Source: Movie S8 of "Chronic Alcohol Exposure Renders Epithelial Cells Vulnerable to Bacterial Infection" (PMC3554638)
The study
The authors set up a cell-culture model of long-term alcohol exposure in Caco-2 human intestinal epithelial cells and test how the cell layer copes with wounding and with bacteria. Cells get medium with 0.2% (v/v) ethanol or 0.2% water once daily for about two months, and confluent monolayers are then used intact or scratched.

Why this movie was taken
It compares wounded monolayers without bacteria (label: Uninfected). Three panels, left to right: Control (water-treated), EtOH (long-term ethanol) and Recovery (long-term ethanol, then two weeks in ethanol-free medium). Each monolayer was scraped with a plastic pipette tip, leaving a linear cell-free gap. Transmitted light (DIC according to the methods), greyscale, no fluorescent marker. One image every 15 min, played at 15 fps; the printed clock runs from 0 to about 45 h. The caption gives 200× magnification, the methods 100× for wound assays; no scale bar. The paper measures wound area relative to each wound's original size.

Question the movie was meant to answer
How does the wound area change over time in each of the three conditions, and do the conditions differ?

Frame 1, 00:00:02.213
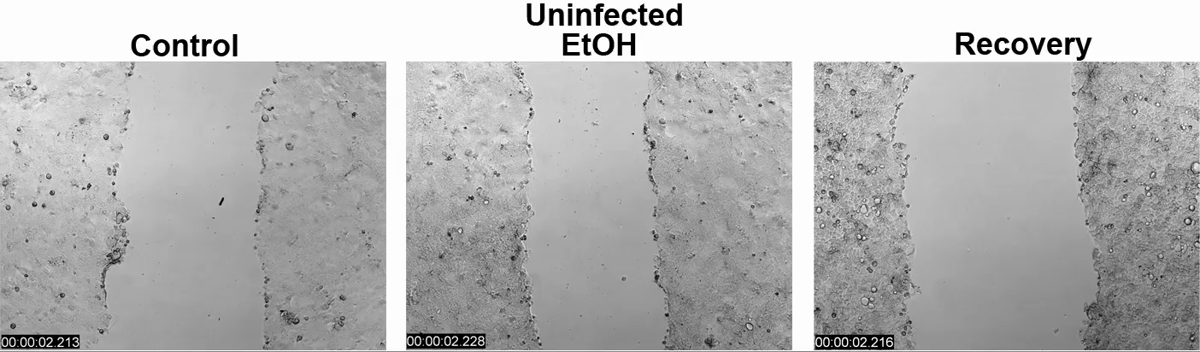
Caco-2 cells come from a human colon carcinoma and, once confluent, form a polarized, enterocyte-like sheet joined by tight and adherens junctions. When such a sheet is broken, cells at the margin lose neighbours on one side. In other epithelia they respond by extending actin-driven lamellipodia, gripping the substrate through integrins and pulling the still-attached rows behind them (restitution). Division adds cells more slowly, so over 45 h both could contribute. The experiment asks whether two months of ethanol changes this repair and whether two ethanol-free weeks restore it. The direction is open: acetaldehyde disrupts Caco-2 tight junctions, but these cells make little alcohol dehydrogenase and brief ethanol alone, up to 150 mM, did not (PMC5153649).

At this moment the sheets are freshly wounded and repair has not visibly begun. In all three, confluent epithelium flanks a nearly bare gap, and the margins are abrupt and ragged, studded with dark, rounded cells or clumps that were probably damaged or peeled back by the tip. No broad, thin lamellipodia are resolved. Recovery also carries many bright, smooth-rimmed bodies far from the wound; these look more like fluid-filled spaces or vacuoles than shed cells, though dying cells cannot be excluded. The Recovery wound starts about half as wide again as the EtOH wound, with Control between. This reflects the scrape rather than physiology, so closure must be judged against each starting area.

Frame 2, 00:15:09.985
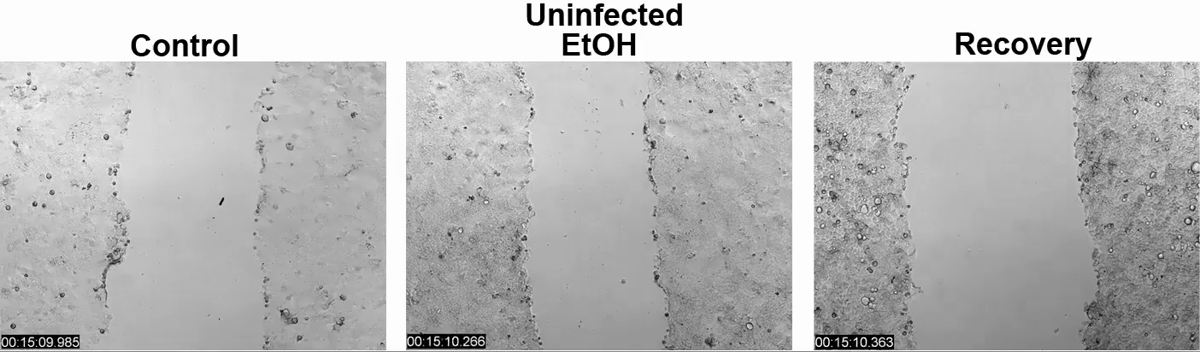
Over these 15 minutes, a single imaging interval, the wounded epithelia do not measurably advance or retract in any of the three conditions. In the Control close-up, the rounded cells along the margin keep nearly the same order and spacing, so they remain stuck to the edge and are not being pushed forward or shed. The EtOH and Recovery margins also keep their ragged outlines, and no broad lamellipodia are resolved.

This tells us that the sheets are not visibly recoiling now, though any fast elastic recoil right after scraping would have been missed. In other epithelia, calcium and ERK signalling begin within seconds to minutes of wounding, while cytoskeletal rebuilding and sheet movement take longer. The margin cells are probably in that early phase, which unlabelled images cannot show. The Control sheet's surface looks smoother, but a slight focus change could explain this without cell flattening. No treatment difference in closure can be judged yet.

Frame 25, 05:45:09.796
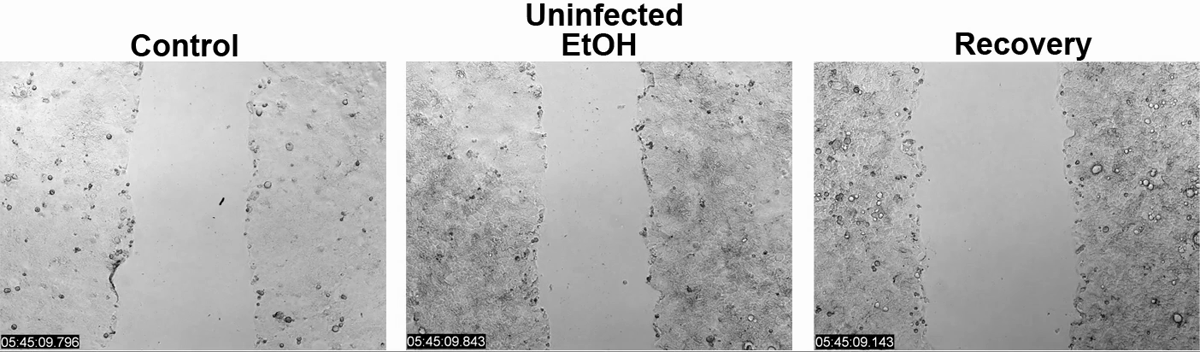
Repair is now under way in all three epithelia: both margins of each wound have crept inward. Each gap has lost roughly one-seventh of its starting area, so no ethanol or recovery effect is yet evident in relative terms. Recovery has covered about a third more distance than the others, but its wound was wider.

The advance is gradual, without a sudden contraction or a burst of single cells escaping, and the margins stay continuous. This fits collective restitution with junctions holding. Control margins now carry thin, smooth rims ahead of some rounded cells, probably flattened spreading cytoplasm. On the EtOH margin, dark rounded cells ride forward with the edge in much the same order, while smoother stretches between them move ahead. Tissue well behind the edges hardly shifts, suggesting that the front rows spread and stretch first. Actin-driven protrusion probably powers this, although individual lamellipodia are not resolved; division cannot be excluded.

Behind the Recovery margins, bright smooth-rimmed bodies come and go over these hours, one growing large near the edge. That turnover suggests fluid spaces filling and emptying rather than fixed dead cells. Patches of the EtOH sheet darken and cell outlines sharpen, perhaps through cell-height changes, but focus drift could do the same.

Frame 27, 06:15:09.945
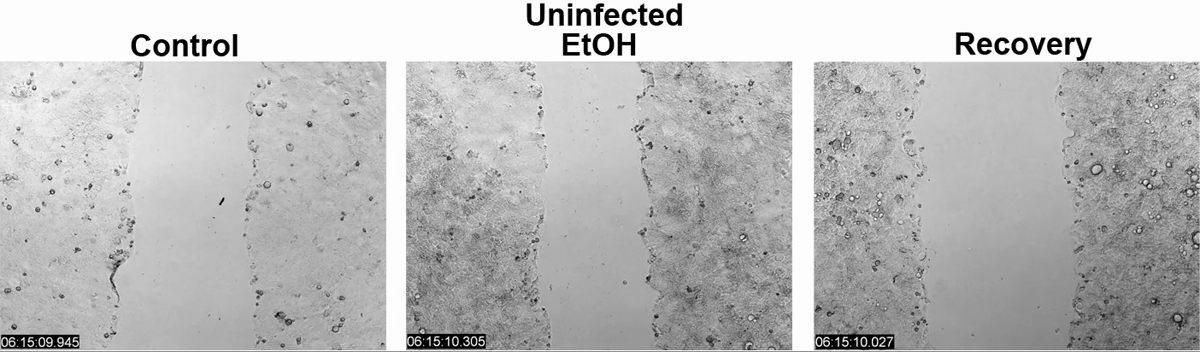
The wounded epithelia hold their course over this half hour. Recovery may narrow by about 1%, at the earlier pace; Control and EtOH change too little to separate from measurement noise. The edges stay continuous, with no retraction, sudden contraction or escape of single cells, so restitution is probably continuing slowly. The interval cannot separate the three conditions.

The clearest change lies well behind the wound edge in the EtOH sheet. There, a small bright body swells into a larger, round, refractile one crossed by a dark bar. A cell rounding up for mitosis could look like this, with the bar as aligned chromosomes. However, other smooth-rimmed bright bodies become distinct elsewhere in the same sheet within the same half hour, so a small fluid space divided by a thin wall is the likelier reading. Without a DNA or membrane marker neither can be proved, and a dying or extruding cell remains possible. The event therefore says nothing about whether ethanol-exposed cells are dividing. The Recovery sheet's refractile bodies largely keep their arrangement, so no wave of shedding is evident.

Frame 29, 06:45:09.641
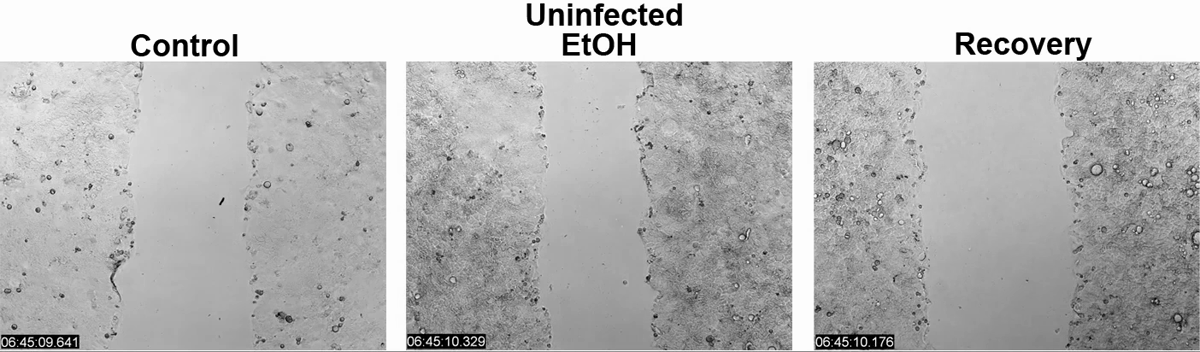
All three wounded epithelia probably keep closing by slow collective restitution, but this half hour adds little: Recovery narrows by about another 1%, and Control and EtOH show no advance above measurement noise. The margins stay continuous, without retraction or single-cell escape, and the conditions still cannot be separated. In the Control close-up, a thin, smooth rim lies ahead of some rounded cells at the margin. This is probably flattened, spreading cytoplasm, so the dark cells do not everywhere form the true leading edge. Whether the rim is an active lamellipodium cannot be told, because it barely moves.

In the EtOH sheet, the refractile body behind the wound kept its dark bar for at least another 15 minutes; by the end, a small round body sits beside a smooth, elongated one. Separating daughter cells would normally match in size, so the unequal pair fits better with two adjoining fluid spaces, one filling faster. Several other bright, smooth-rimmed bodies appear across the same sheet within this half hour, both beside the pair and on the other side of the wound. The EtOH epithelium is therefore probably beginning a wider episode of local fluid accumulation, and nothing here shows that division contributes to closure.

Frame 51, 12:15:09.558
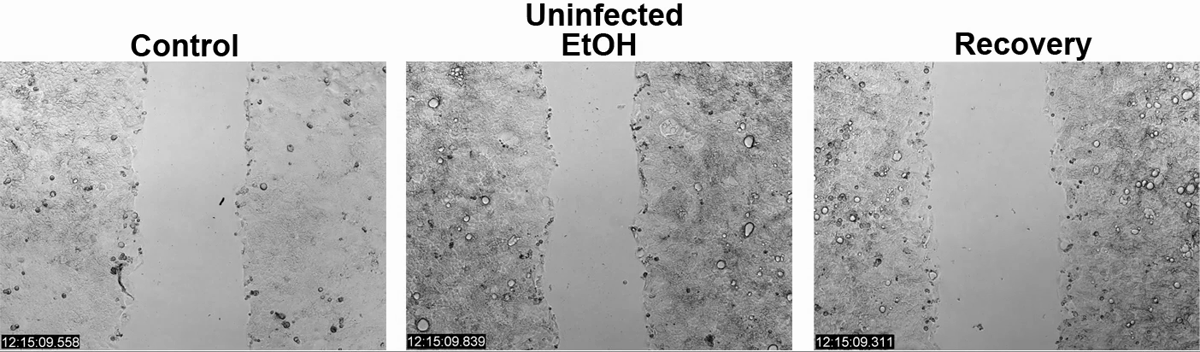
All three epithelia keep closing slowly by collective restitution. Over these 5.5 hours each wound loses about one-seventh of its 06:45 area, a fractional pace close to the first hours, so no ethanol or recovery effect is resolved. The margins remain continuous. On the EtOH edge, dark rounded cells are still carried forward in order, and smoother, flattened stretches reach slightly ahead, probably by spreading.

Behind the margin, the EtOH sheet gains smooth-rimmed refractile bodies that swell over hours. The elongated body of the earlier unequal pair grows into a lasting teardrop, which rules out ordinary mitosis. Another large body appears near the margin by about 10:15, then shrinks and crumples by 12:15. In Recovery, a large body near the edge dwindles from about 09:30 to a small remnant by 12:15 while a new one grows farther back. Filling and collapse suggest fluid trapped in blisters, lumens or vacuoles, perhaps driven by ion transport, though dying cells remain possible. Control shows few, but one field per condition cannot establish an ethanol effect, and the sheets still advance despite them.

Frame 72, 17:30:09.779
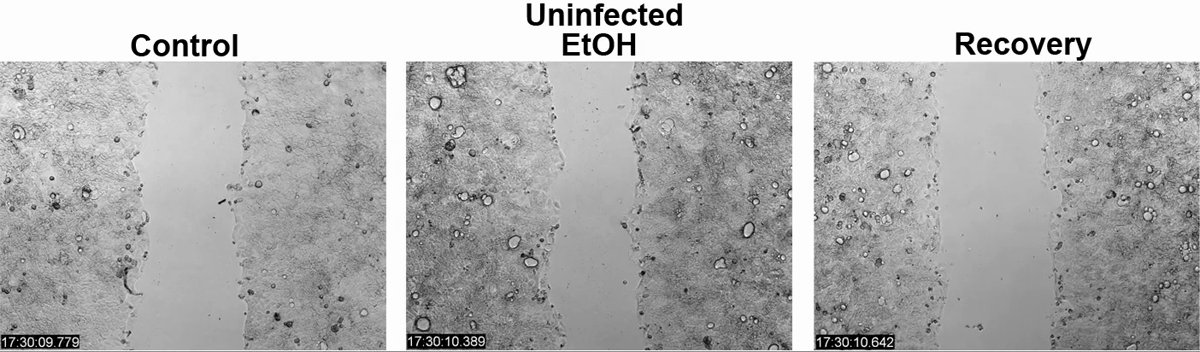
All three epithelia are still closing their wounds slowly and collectively. Over these 5.25 hours each gap loses roughly an eighth of its 12:15 area, so no ethanol or recovery effect on closure is resolved. The margins remain continuous. Smooth, flattened stretches lead between the dark rounded cells, consistent with spreading cells still joined to the rows behind. In Control, a dark rod that had lain still on the bare substrate just ahead of the edge starts to swivel at 17:00-17:30; marginal cells have probably reached it with thin protrusions that are not resolved here.

Behind the edges, the epithelium keeps forming refractile swellings. In EtOH, the crumpled one near the margin refills by 13:15, a second enlarges beside it and a multilobed cluster expands farther back, probably fluid collecting in neighbouring blisters or lumens that touch or merge. A dark, round body also appears among small refractile ones by 13:15 and persists for hours, too long for ordinary mitotic rounding; a dying or extruded cell is more likely. Control now develops swellings too, which weakens the earlier hint of an ethanol-linked difference. Its cell outlines also sharpen, perhaps through cell-height or border-tension changes, though focus drift could contribute. Even beside swellings, the EtOH margin stays intact.

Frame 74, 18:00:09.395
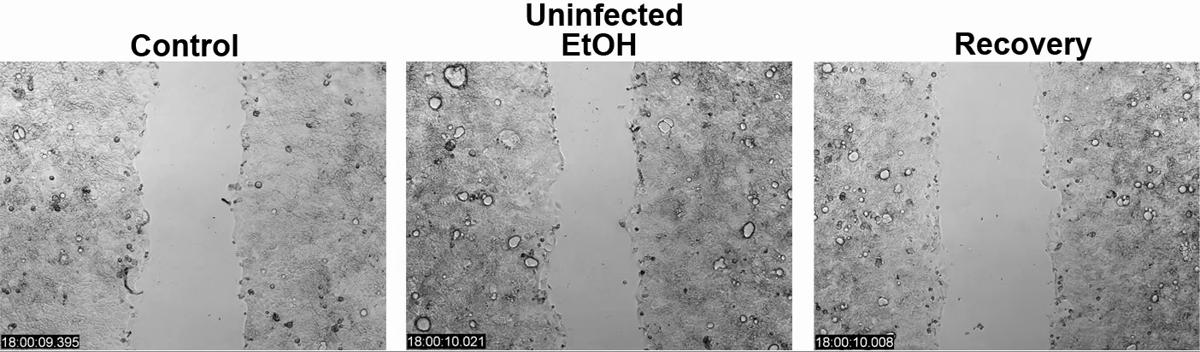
The Control edge now visibly exerts force on something ahead of it. The dark rod lying on the substrate swings through a large angle within this half hour and ends with its near end against the marginal cells. A sheet advancing too little to measure has thus reached out and pulled, as actin-driven protrusions gripping an object would do; the protrusions themselves are not resolved. This supports crawling at the margin over passive pushing from behind. None of the epithelia advances measurably, and the EtOH margin keeps its smooth protruding stretch and dark cells in order.

Behind the EtOH wound, neighbouring swellings appear to merge. Within the first 15 minutes, the multilobed body loses most of its internal partitions; by 18:00 it has one open interior with a scalloped rim and much the same footprint. This supports fluid-filled blisters or lumens joining as thin walls give way, and fits a dying-cell cluster less well. Nearer the margin, a faint, mottled patch expands into a pale, rounded body still crossed by fine lines, probably an earlier stage of filling. In Recovery, a small partitioned swelling also becomes distinct, so this behaviour is not confined to ongoing ethanol exposure. Closure still cannot be separated by condition.

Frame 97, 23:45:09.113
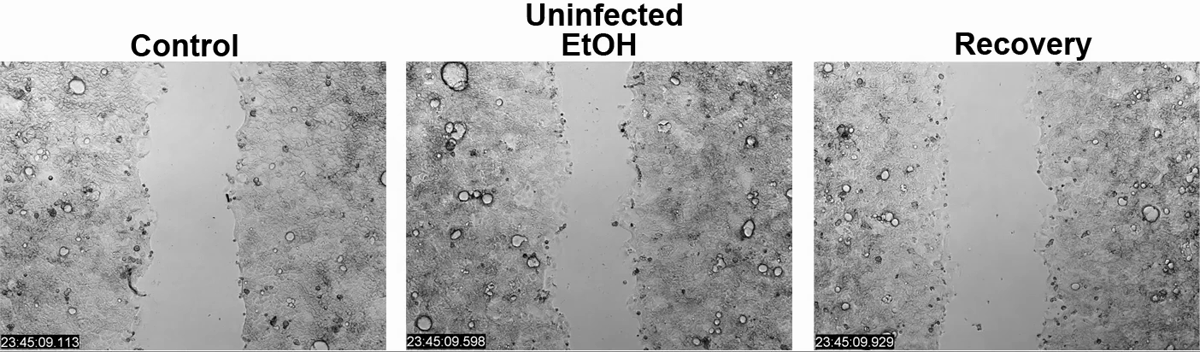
All three epithelia remain continuous and keep closing. Over these 5.75 hours EtOH loses about 15% of its 18:00 gap, Recovery about 13% and Control about 10%. In distance, Recovery advances most and Control least. Control has also slowed to roughly half its early pace. That hints at a lag in Control, the opposite of an ethanol defect, but single fields make it provisional. The Control edge draws the dark rod against itself by 19:00 and then holds it there, so protrusions adhere to what they meet.

Behind the edges, the swellings continue to fill, merge and empty. In EtOH, the large scalloped body shows a curved partition low inside it by about 20:30, which then shrinks toward the rim as the body becomes bigger and smoother. This fits an adjoining compartment being absorbed under fluid pressure. The pale body near the EtOH margin fades without opening the sheet, so it probably drained. In Control, one swelling enlarges until about 22:45, then collapses to a slit, while others keep growing; in Recovery, a partitioned swelling becomes a single round one. Fluid cycling is therefore probably general to these Caco-2 sheets. The dark EtOH body persists, further disfavouring mitosis.

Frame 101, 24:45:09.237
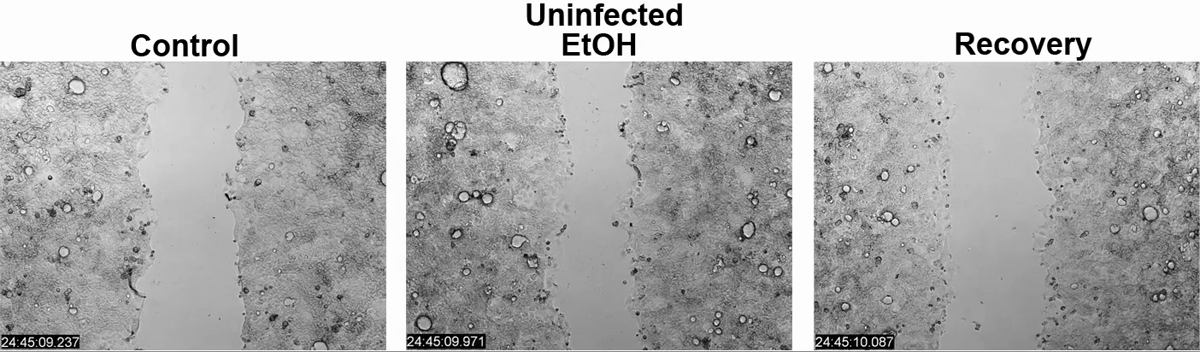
The wounded epithelia advance only slightly over this hour. The EtOH and Recovery gaps each narrow by about 3%, a little above the recent pace, and Control by 1-2%, close to what can be resolved, so slow restitution continues. The Recovery margins stay continuous, and their dark rounded cells keep their order and spacing. Thin, smooth cells with faint outlines lie beside and slightly ahead of them. They are probably flattened, spreading epithelium still joined to the sheet, although no single protrusion can be followed.

Behind that margin, a small Recovery body divided by dark bars becomes a clearer refractile compartment within 15 to 45 minutes and another swelling enlarges after 24:15, while the largest barely changes. This fits small fluid spaces filling and joining, though a changing dying cell is possible. In EtOH, the cluster below the largest swelling rearranges: it looks nearly clear inside at 24:00, is divided into several chambers by 24:15 and is still partitioned at the end. Adjoining compartments are probably pressing on or overlapping one another, so partitions can appear as well as vanish. Neither change disturbs the wound edge.

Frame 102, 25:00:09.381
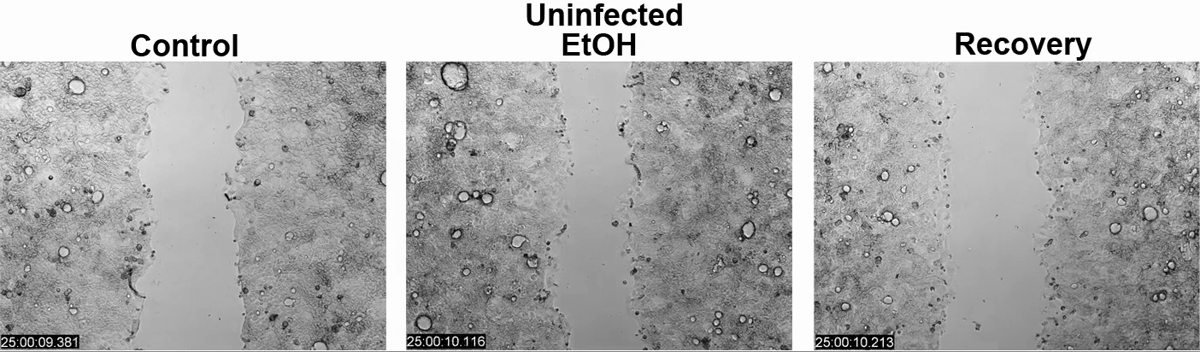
None of the three wounded epithelia advances measurably over this single 15-minute interval, as expected if slow collective restitution continues, since each gap would narrow by only about half a percent. On both EtOH margins the dark rounded cells and short chains keep their places. Smooth, flattened cytoplasm lies slightly ahead of some of them on the side facing the larger gap indentations, but its faint outline is too close to the noise to call active protrusion.

The visible change is again turnover of the swellings. The EtOH cluster beside the dark body loses much of its internal partitioning, its main chamber now clearer and more oval, so compartments are probably joining within minutes. A tiny refractile body becomes distinct well inside the EtOH sheet, while another beside the teardrop-shaped swelling fades. In Recovery, a medium swelling visibly enlarges. Small fluid spaces are probably filling and emptying, though a slight focus change could contribute. The largest EtOH swellings hold their size, so not every compartment is changing at once. Nothing here separates the conditions.

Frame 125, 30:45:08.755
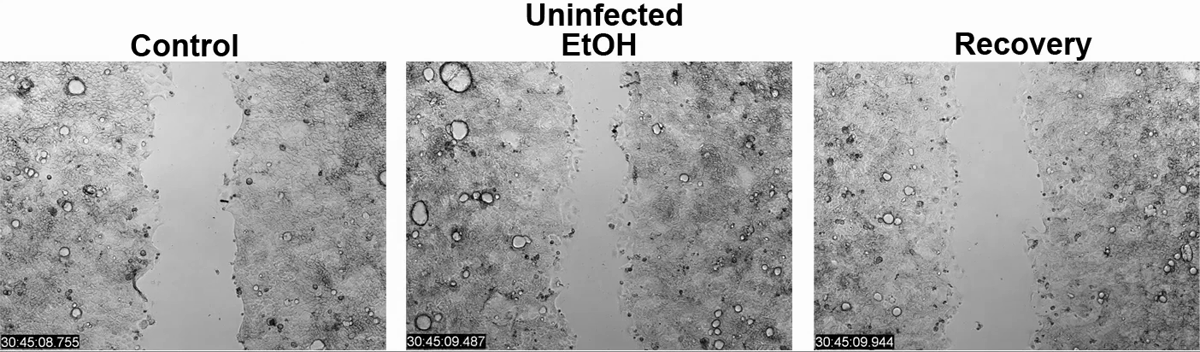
The epithelia keep closing by collective restitution. From 25:00 the Control gap loses about an eighth of its area, Recovery a sixth and EtOH roughly a quarter. In distance, however, EtOH and Recovery advance about equally, each roughly a third to a half farther than Control; EtOH's larger fraction partly reflects its narrow gap. This strengthens the hint of a Control lag, argues against an ethanol repair defect, and shows that Recovery shares the faster pace. Single fields keep it provisional.

Swellings and pale patches farther back in the EtOH sheet barely move while its margin advances, so cells between them and the edge are probably spreading and stretching rather than the whole sheet sliding. Faint, flattened cytoplasm reaches beyond the dark marginal cells, and the edge stays continuous.

Swellings turn over independently. In EtOH, one partitioned cluster opens into a smooth oval, a swelling near the margin collapses between 27:00 and 27:45, and the largest gains a lasting internal line, probably a wall of an adjoining compartment. From about 26:00 a broad, faint patch with cell outlines across it appears near the margin, probably sheet lifted off the substrate by fluid. Recovery's largest swelling collapses too. Such repeated filling and emptying favours fluid spaces over dying cells.

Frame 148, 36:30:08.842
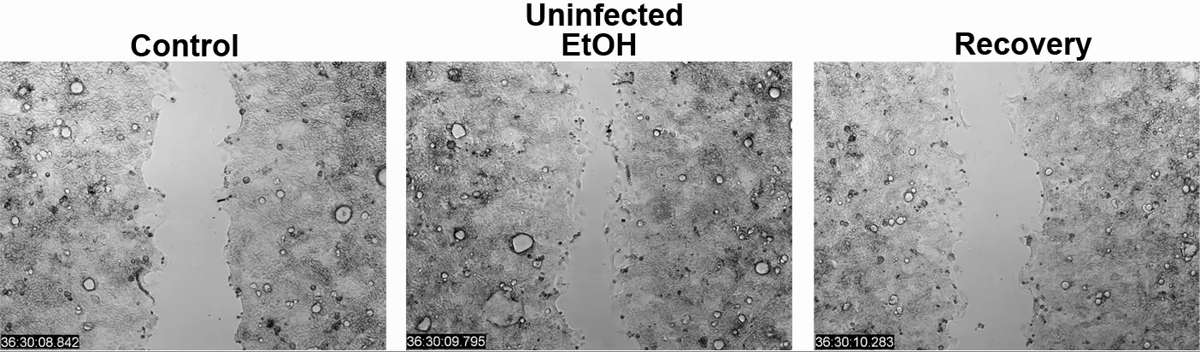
The EtOH epithelium is still closing its wound fastest in relative terms. Its gap loses over a third of its 30:45 area, against about a sixth in Recovery and an eighth or less in Control. EtOH and Recovery margins travel similar distances, both clearly farther than Control's, so nothing suggests an ethanol repair defect. Faint, flattened cytoplasm reaches beyond the dark EtOH marginal cells on both sides, probably spreading cells still joined to the sheet. The opposing margins come very close beside a dark clump but have not clearly met.

The Control and Recovery edges become lobed. In Control, a notch is closed off by thin cytoplasm, leaving a small round space behind the new edge, probably bare substrate. In Recovery, thin cell arms extend on both sides of the gap. Some marginal cells therefore lead while neighbours lag.

EtOH's largest swelling shrinks from about 32:45 and crumples to a small dark remnant by 35:30, so it probably leaked gradually. A large oval one instead vanishes within 15 minutes, between 33:00 and 33:15, as if its wall burst. One near the margin grows; it looks indented at 34:30 and smooth again by 35:30. Such independent fates suggest local fluid balance and leakage. No hole opens where swellings empty.

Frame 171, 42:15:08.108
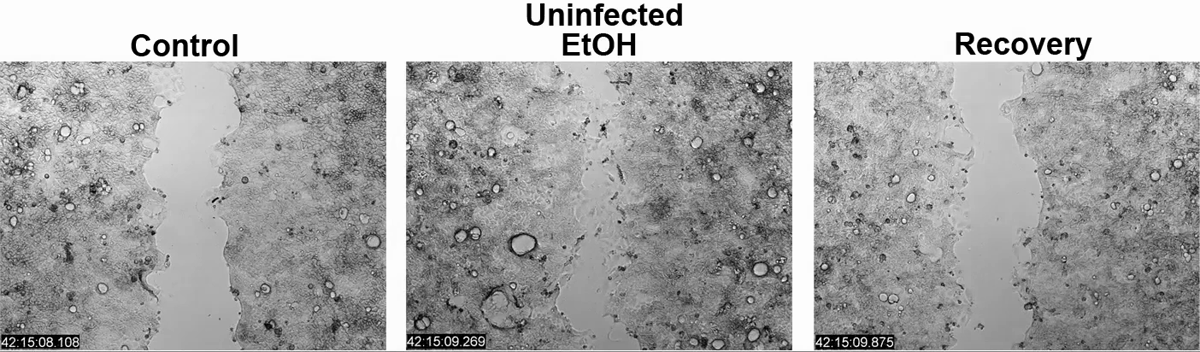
The EtOH epithelium keeps leading the closure in relative terms. Its gap loses more than half of its remaining area as flattened cells from both sides spread around the dark marginal clump and probably meet there by about 41:00. The wound is then divided into a notch at one end, a thin strip and a larger pocket; new junctions cannot be seen. Starting narrowest favours EtOH on relative area, so faster repair is not proven, but a closure defect looks unlikely. Recovery and Control each lose about a seventh. In Control, one margin barely moves while the facing one creeps inward, carrying its dark rod, so advance depends on local spreading rather than a uniform push.

Recovery's edge shows leading and lagging cells. A thin arm of cells lengthens and closes round a bay, trapping bare substrate behind the new front, while the facing edge grows a pointed lobe between smooth concave arcs.

The swellings keep filling and emptying. Control's largest shrinks away between 37:30 and 39:15, and another, stable until 41:15, is a lobed cluster by 42:15, probably after leaking. The large, faint EtOH patch, with cell outlines visible across it, gains a fuller dark rim, probably a dome of sheet lifted by fluid.

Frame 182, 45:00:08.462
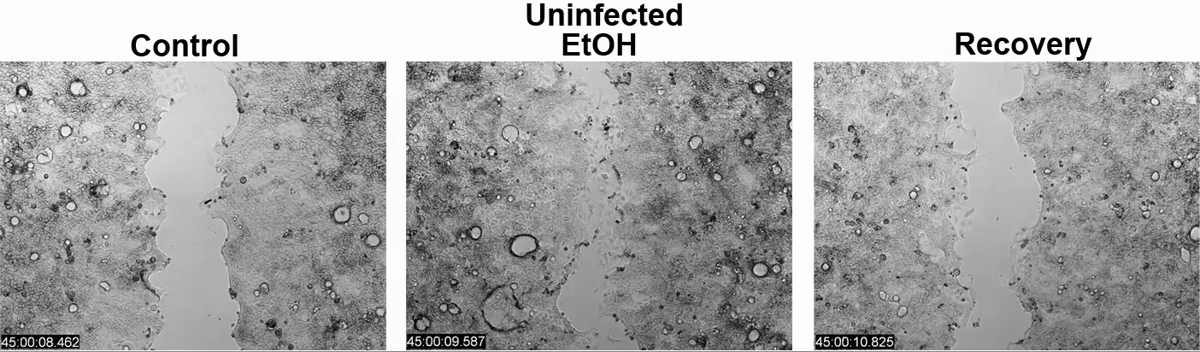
The EtOH epithelium has sealed most of the middle of its wound. Flattened cells now replace the thin strip there, and the scalloped rim that bordered it can no longer be traced, so opposing cells have very probably met. New junctions cannot be seen, and a notch at one end and a larger pocket toward the other stay open. The Control and Recovery gaps are still continuous and narrow by only about 5%. At the end, EtOH has closed the largest share of its wound, but it started narrowest; in distance, Recovery has advanced farthest, and each condition is a single field. The movie argues against an ethanol closure defect in uninfected sheets without proving faster repair.

Behind the EtOH edge, a small ring inside a pale patch expands from about 43:45, is notched at 44:30, and is large and nearly smooth by 45:00, probably as adjoining fluid spaces merge. One of a neighbouring pair loses its partition by 43:15, while its partner collapses only after 44:30. In Control, a swelling enlarges within an hour. Local filling and leakage therefore continue even as the wound seals.

